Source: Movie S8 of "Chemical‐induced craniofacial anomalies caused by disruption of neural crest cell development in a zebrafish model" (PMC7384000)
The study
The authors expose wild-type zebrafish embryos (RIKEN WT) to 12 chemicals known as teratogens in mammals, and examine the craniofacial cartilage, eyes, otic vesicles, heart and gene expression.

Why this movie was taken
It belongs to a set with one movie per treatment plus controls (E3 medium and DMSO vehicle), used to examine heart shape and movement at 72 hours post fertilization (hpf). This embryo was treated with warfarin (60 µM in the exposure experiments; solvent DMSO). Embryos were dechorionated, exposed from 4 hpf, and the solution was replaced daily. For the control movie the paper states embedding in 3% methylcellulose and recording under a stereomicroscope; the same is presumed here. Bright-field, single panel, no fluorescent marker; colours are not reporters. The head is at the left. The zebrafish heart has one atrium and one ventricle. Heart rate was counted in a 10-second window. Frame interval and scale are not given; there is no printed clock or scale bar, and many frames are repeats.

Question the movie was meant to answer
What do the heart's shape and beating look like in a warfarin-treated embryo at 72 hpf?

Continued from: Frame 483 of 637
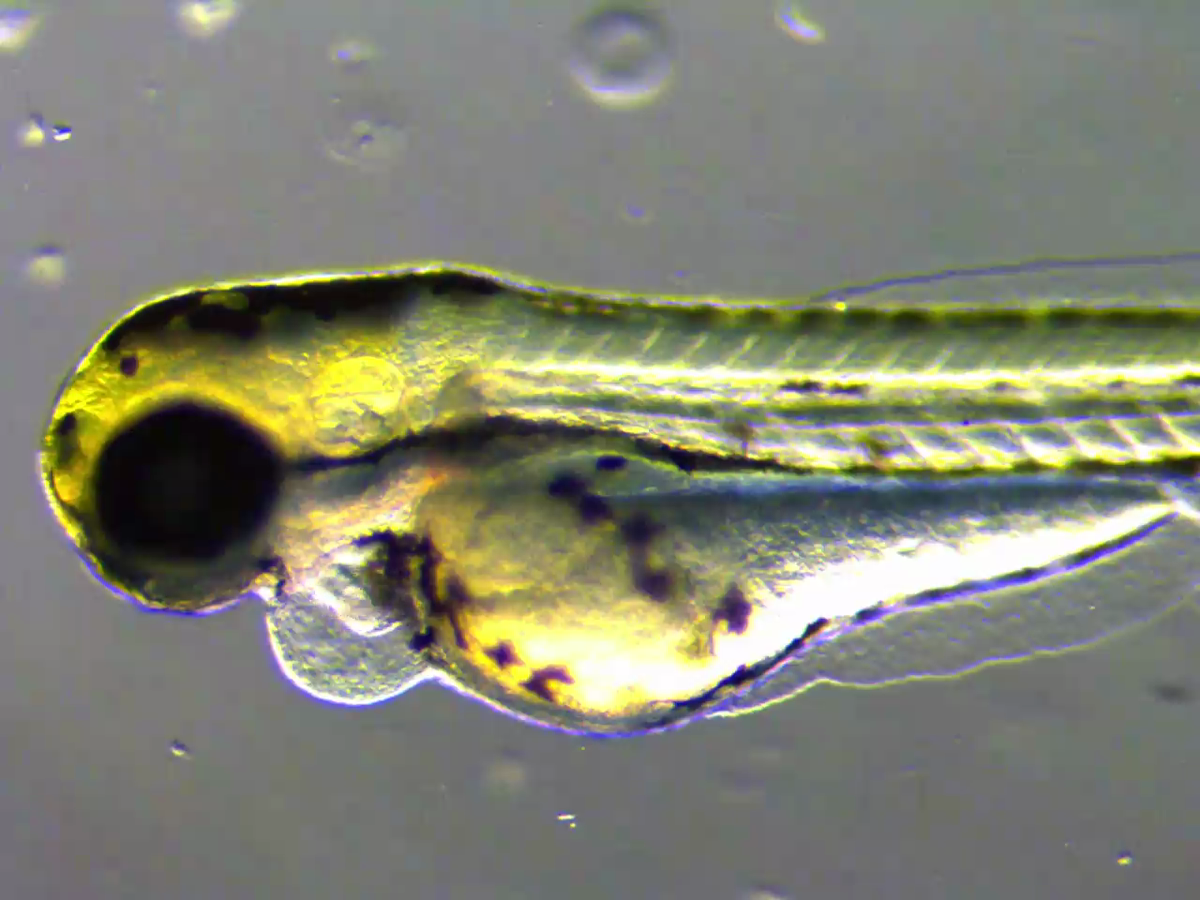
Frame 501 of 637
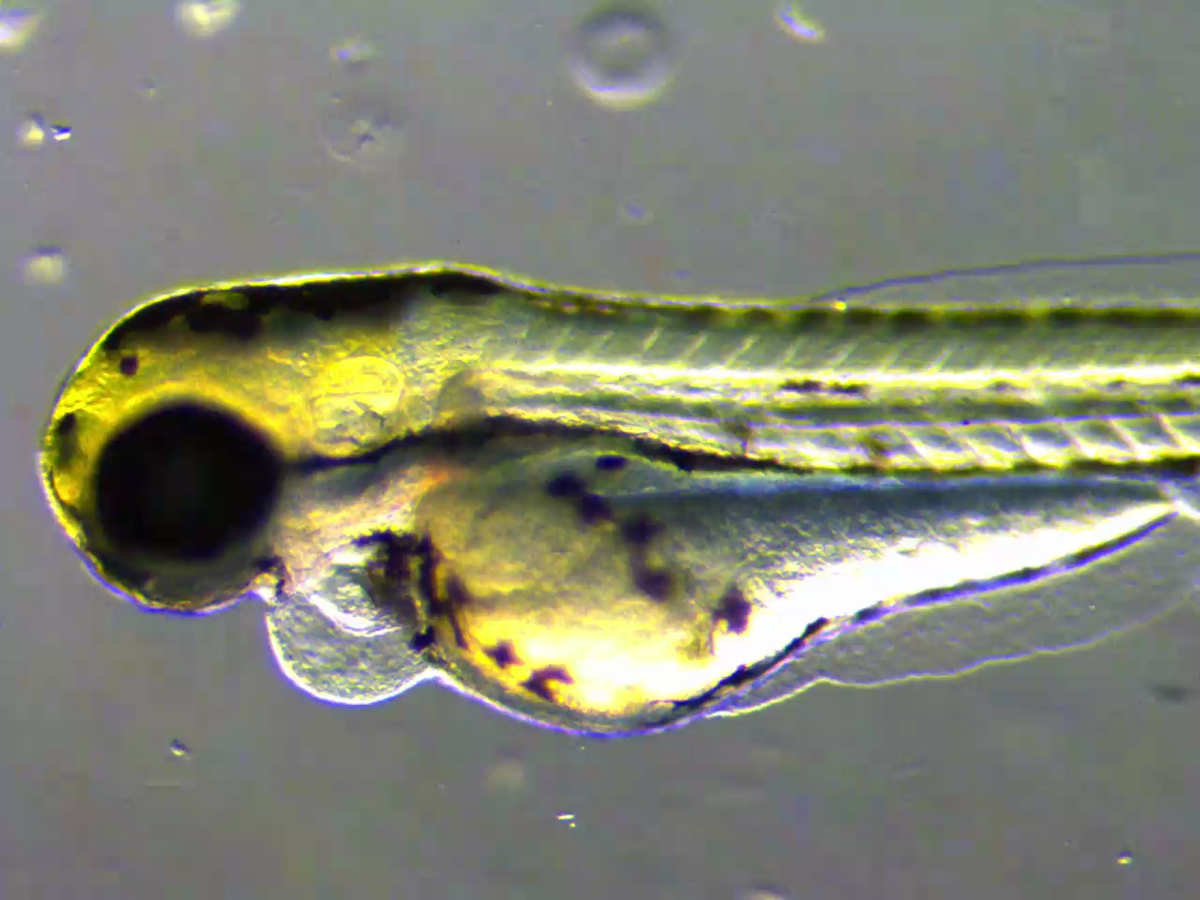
The heart opens and closes once more. The presumed ventricle springs from its drawn-in state into the broad form within the first few frames, then shortens, and by the current frame it is folded around a small greyish interior. Its throat-facing wall moves out as far as in previous beats, so the chamber regains its usual volume before folding.

This is the same order seen in every recent cycle: draw in, open abruptly, fold, stay compact. Such constancy means the cardiomyocytes are relaxing fully between contractions and that excitation reaches them at regular intervals; I see no skipped or extra beats in this stretch.

The tissue among the pigment cells stays dark, so atrial emptying is still not shown. The reddish patch above the heart does not follow the ventricle, and the pericardial oedema is unchanged, while the trunk vessels continue to show movement.

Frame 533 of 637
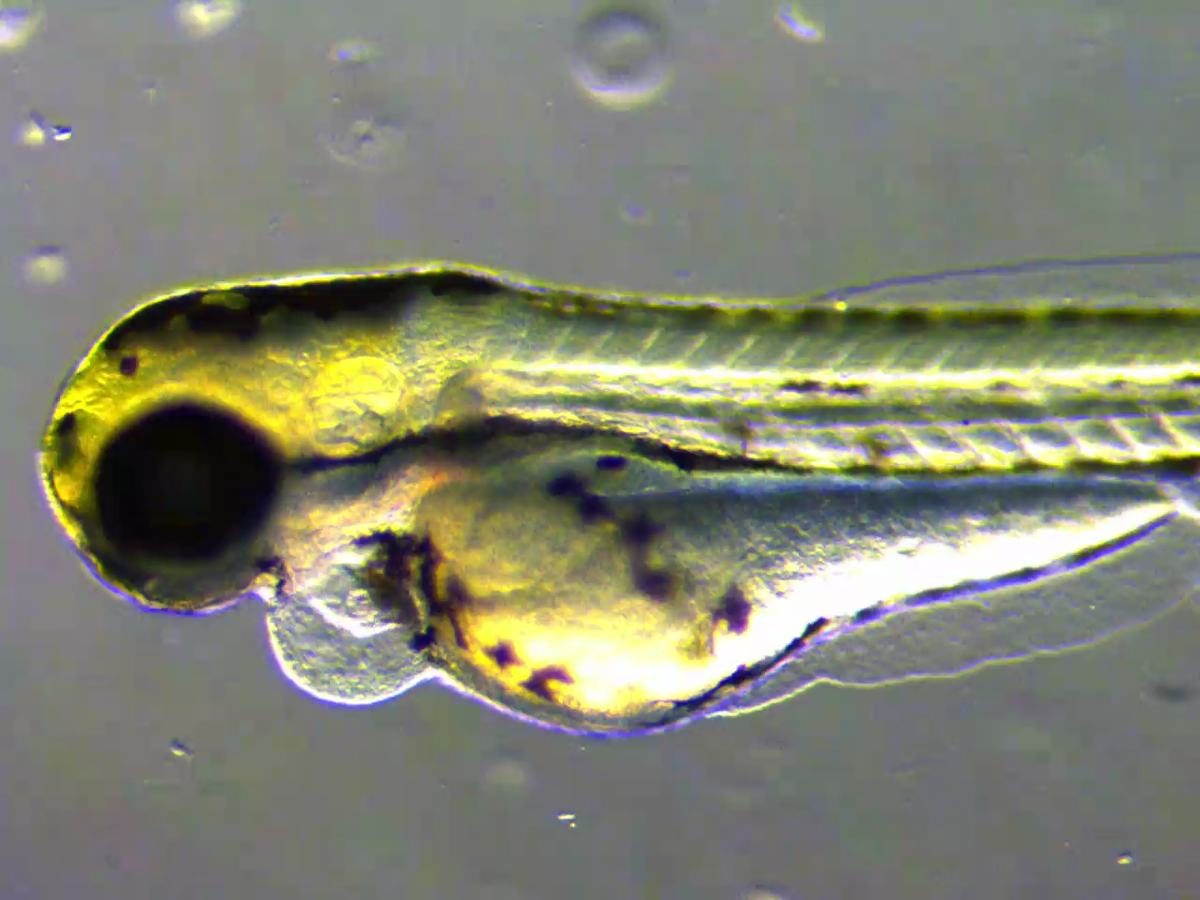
The heart makes one full cycle and ends at the start of another, with the presumed ventricle just sprung open. From its folded state the chamber draws in, opens to a broad form around a greyer interior, folds and draws in again, and in the current frame it is open once more: the rim is straight and angular and the ring-like fold stands out. The opening matches the filling form seen early in the movie in both shape and size, so contractility has not declined.

The tissue among the pigment cells beside the yolk changes tone slowly over the interval rather than in step with the two openings, so it does not show an atrium refilling. The border between it and the ventricle does move toward the yolk at each opening, which is compatible with atrial emptying.

The pericardial oedema and the reddish patch do not follow the beat. Texture travels clearly tailward in the aorta over this stretch and headward in the vein, so these beats are driving blood around the trunk.

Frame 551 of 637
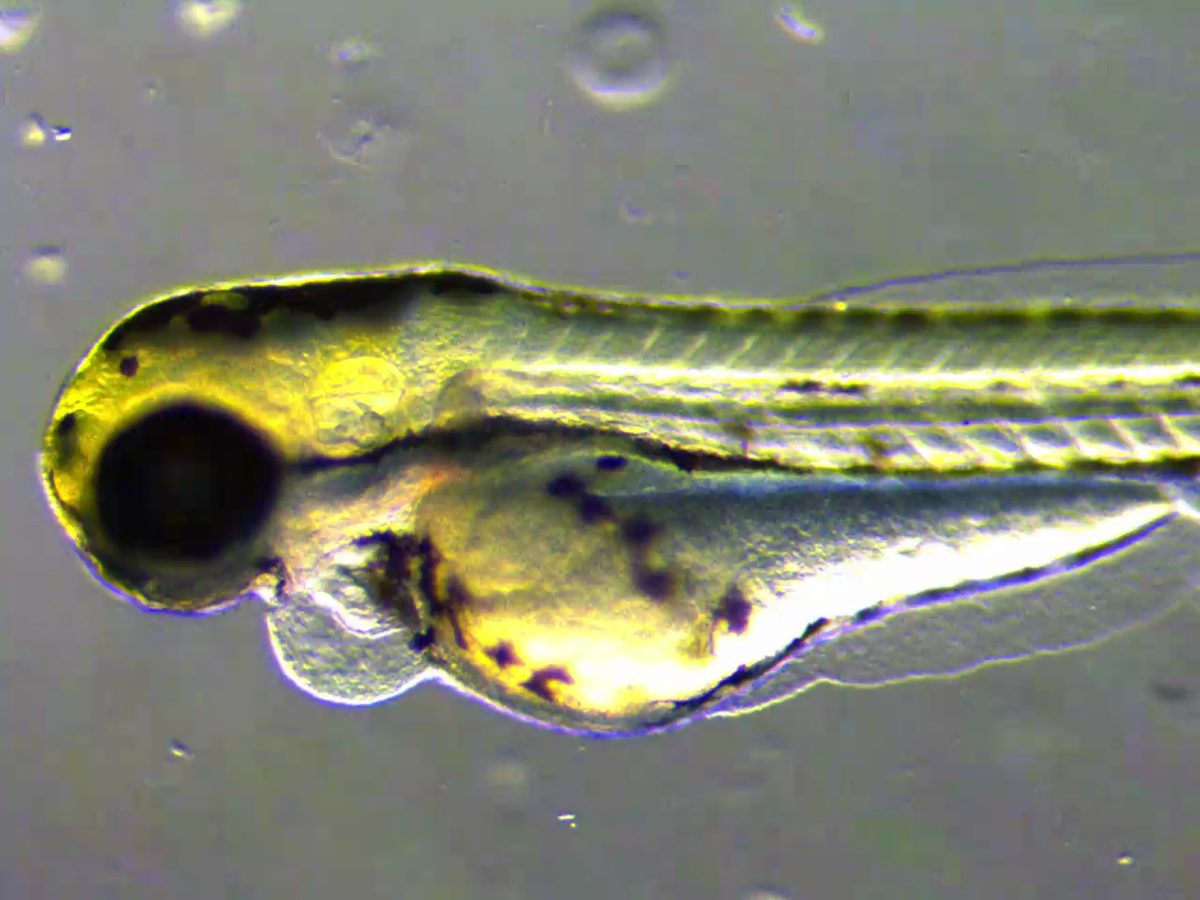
The heart shortens after the filling that ended the last interval. The presumed ventricle starts broad, its bright folds crowd together over the next several frames, and it then stays compact. In the current frame the throat-facing wall is drawn in toward the yolk, the state that comes just before another opening. No new opening falls within this stretch, because it covers slightly less than one beat.

The folding is slower than the opening. In the DMSO control too, the ventricle takes in blood in one quick step and loses it over several frames, so this phase probably includes ejection.

The tissue among the pigment cells varies only within its usual noise and adds nothing on atrial emptying. The pericardial oedema keeps its outline and the reddish patch above the heart does not pulse. Texture in the aorta moves strongly tailward while the ventricle shortens, direct evidence that blood is being carried away from the heart.

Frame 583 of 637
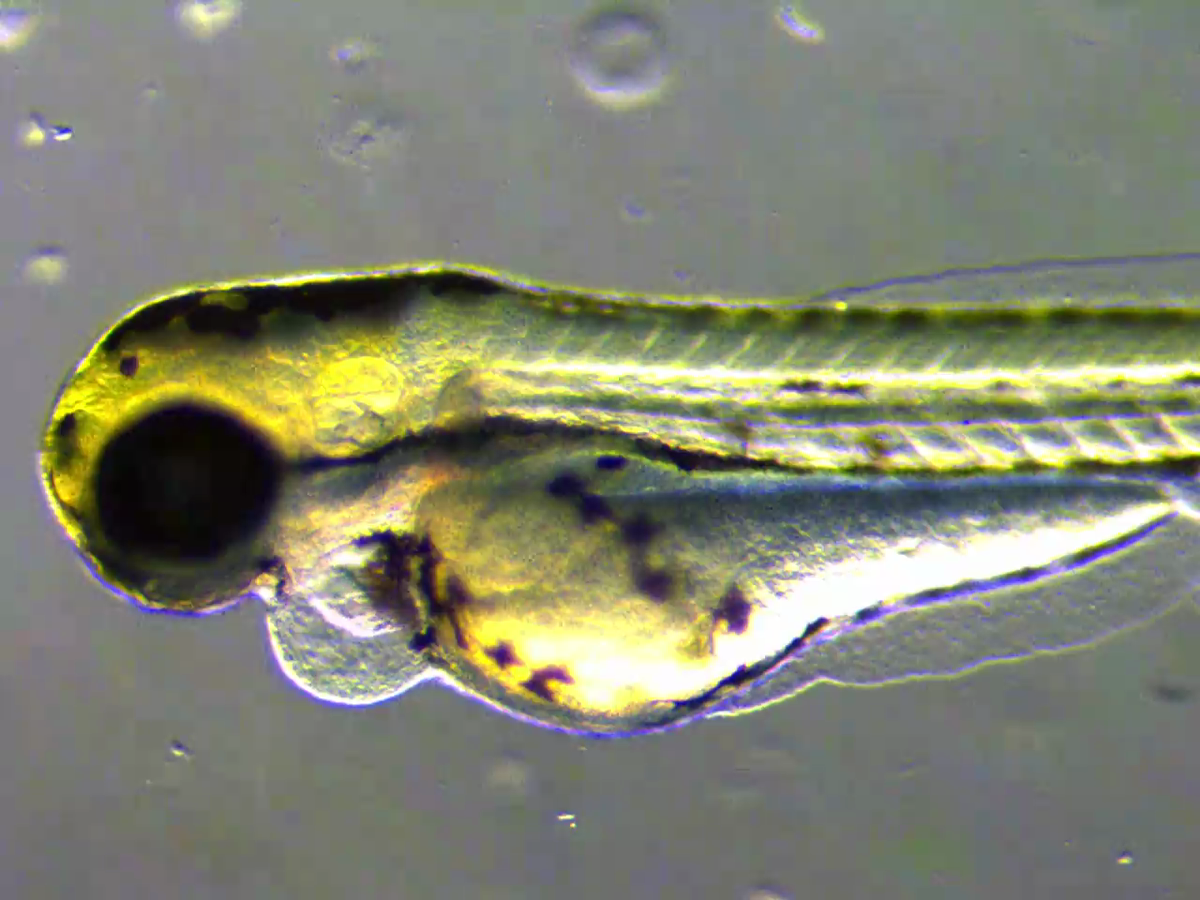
The heart opens twice in this interval. The presumed ventricle springs open almost at once from its drawn-in state, folds, draws in again and reopens, and by the current frame its folds are crowding back as it shortens. The spacing between the two openings is close to that of earlier beats, so the rhythm is steady.

At each opening the border between the ventricle and the dark tissue among the pigment cells shifts toward the yolk, then returns as the chamber folds. An atrium emptying into the ventricle would look like this, and so would a ventricle that simply swells against or over the tissue behind it. The colour of that tissue does not help, because it does not follow the beat. Alternation of the chambers is therefore likely from the quick filling, but is not seen directly.

The pericardial oedema is unchanged and the reddish patch above the heart does not pulse. Blood continues to travel tailward in the aorta and headward in the cardinal vein.

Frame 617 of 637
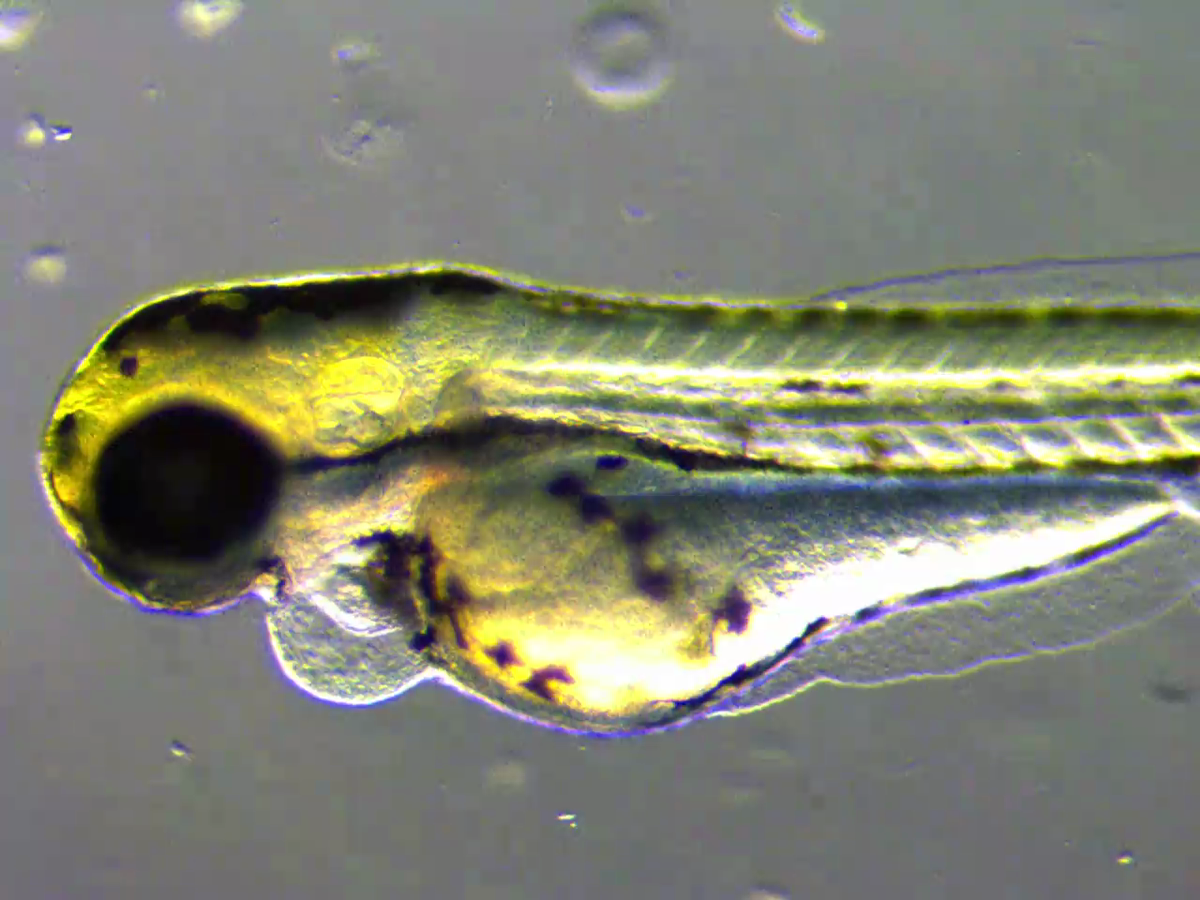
The heart completes another cycle and is about to begin the next. The presumed ventricle, folded at first, draws in its throat-facing wall, springs open to the broad form about halfway through, then folds again. In the current frame it is compact with its bright folds closely packed, late in the cycle rather than partly relaxed. The amplitude is the same as in earlier beats, so this heart shows no fatigue near the movie's end.

The tissue among the pigment cells shifts in tone only gradually, without a change tied to the opening, so it gives no independent evidence of the atrium.

The pericardial oedema keeps its outline and the reddish patch above the heart does not pulse. In the DMSO control a broad red vein leading into the heart brightens and fades with every beat, so the steady patch here suggests that venous inflow near the heart is weaker, carries fewer red cells or follows a different route. The trunk vessels nevertheless show continued flow, tailward in the aorta and headward in the vein.

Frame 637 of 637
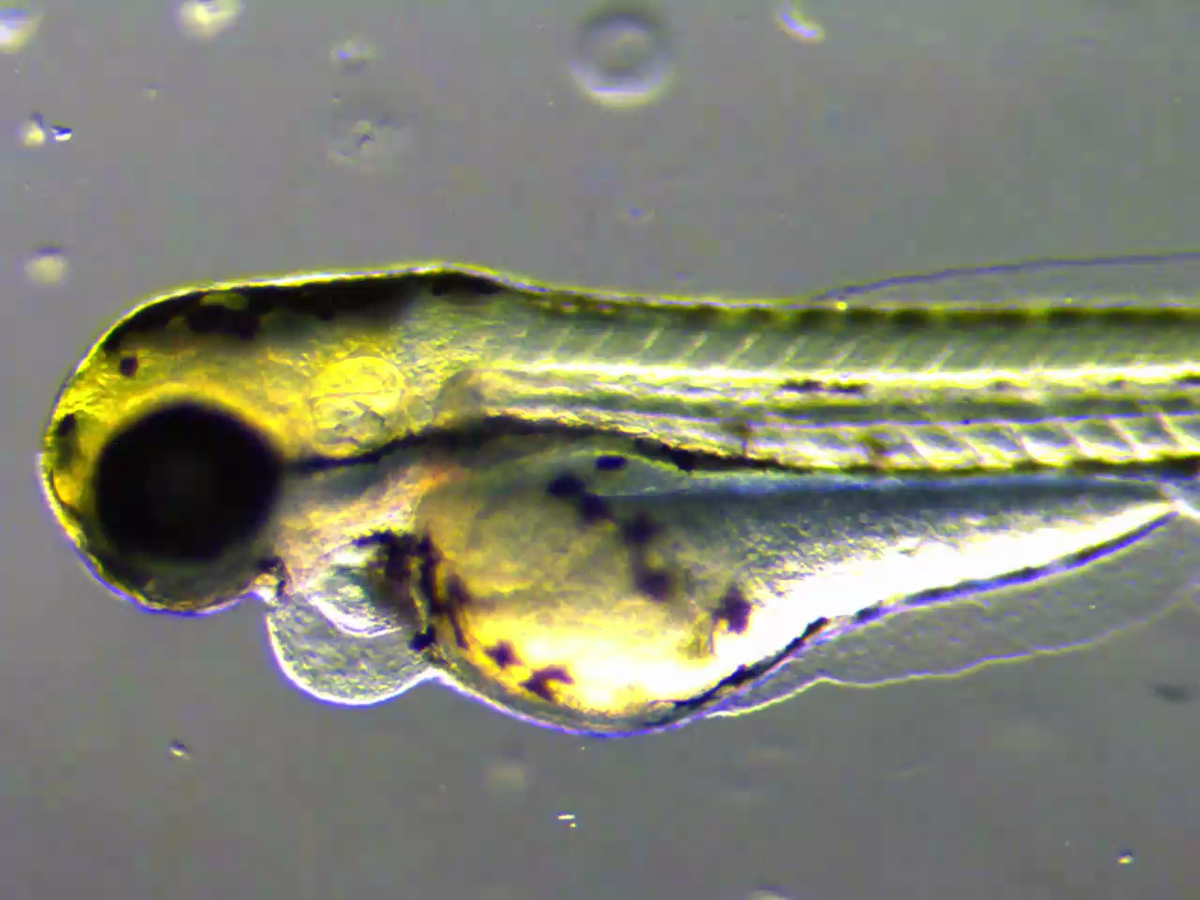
The heart makes a last full beat. The presumed ventricle's throat-facing wall draws in, the chamber springs open into its broad, angular form, and its folds then crowd together until it is compact in the final frame. The dark tissue among the pigment cells does not change tone with this beat.

Over the whole movie, this warfarin-treated heart beats regularly, about once every 23 frames, with little change in the size of the wall movement. If the recordings share a frame rate, that is roughly a tenth slower than the single DMSO embryo and a fifth slower than the untreated one. The beat drives blood: texture runs tailward in the aorta and headward in the cardinal vein throughout. The pericardium stays oedematous, whereas both controls have a snug sac. The ventricle looks pale and the venous patch does not pulse, unlike the red, beat-locked filling of the controls, so red-cell content or output is probably reduced, and chamber alternation is inferred from the abrupt filling rather than seen. Weak output, leaky vessels or poor fluid clearance could each underlie the oedema, and one embryo per treatment cannot show how general it is.

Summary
The zebrafish heart pumps by alternation: the atrium fills from veins crossing the yolk, then empties into a relaxing ventricle, whose contraction ejects blood toward the arch arteries and aorta. In this warfarin-treated embryo the presumed ventricle repeats one sequence from start to end: its throat-facing wall draws in, the chamber springs open within a few frames, and bright folds then crowd together for most of the cycle. The eye, head and pericardial wall stay still, so the movement is local to the heart. From about frame 160, where repeated frames no longer upset the timing, openings come every 22 to 24 frames, with little change in wall excursion; the stretch from frames 251 to 501 contains ordinary full beats (open, for example, at 257, 279 and 347).

Blood circulates in the trunk. Beneath the notochord the texture of the dorsal aorta travels tailward and that of the cardinal vein headward, as in the DMSO control, while neighbouring muscle and yolk stay still. The swollen pericardium keeps its outline throughout, so its fluid probably accumulated before recording.

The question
The heart beats regularly and drives forward flow, but inside a distended, translucent pericardial sac whose lower part holds no cardiac tissue (frames 1, 225 and 637). Both controls have a snug pericardium. The beat takes about 22.9 frames, against 20.6 in the DMSO embryo and 18.7 in the untreated one; if the movies share a frame rate, this heart is roughly 10% slower than DMSO, though these are single embryos and the rate in beats per minute is unknown. The throat-side wall moves by about a tenth of the eye's height per beat and the yolk side far less. In the DMSO control, red blood fills the ventricle in one abrupt step and leaves over several frames. The abrupt opening here probably has the same cause, atrial contraction, but pigment hides the atrium: the tone of the tissue beside the yolk does not follow the beat, and only its border with the ventricle does. Looping and chamber shape cannot be judged firmly, and stroke volume is not measurable.

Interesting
First, the ventricle stays pale even when broad, and the reddish patch above the heart does not pulse, whereas in both controls the vein entering the heart changes redness with every beat. The head, too, shows little of the vessel flicker seen in the DMSO embryo. Fewer red cells, weaker output or altered venous inflow could explain this; confidence is moderate in the difference and low in the cause. Red-cell and endothelial reporters, with high-speed imaging, would separate these.

Second, texture in the trunk vessels advances about half as far per step as in the DMSO embryo. This suggests slower flow, with low confidence because scale and frame rate are assumed equal and frames repeat. Particle tracking at high speed in several embryos would test it.

Third, the oedema is prominent despite a regular beat, persistent trunk circulation and no obvious haemorrhage or trunk defect. That makes heart stoppage an unlikely cause but leaves reduced output, leaky vessels or impaired fluid clearance. Earlier time-lapse imaging could establish whether weak flow precedes swelling; fluorescent dextran would test leakage, and vitamin K rescue would test whether the effect depends on warfarin's known target pathway.

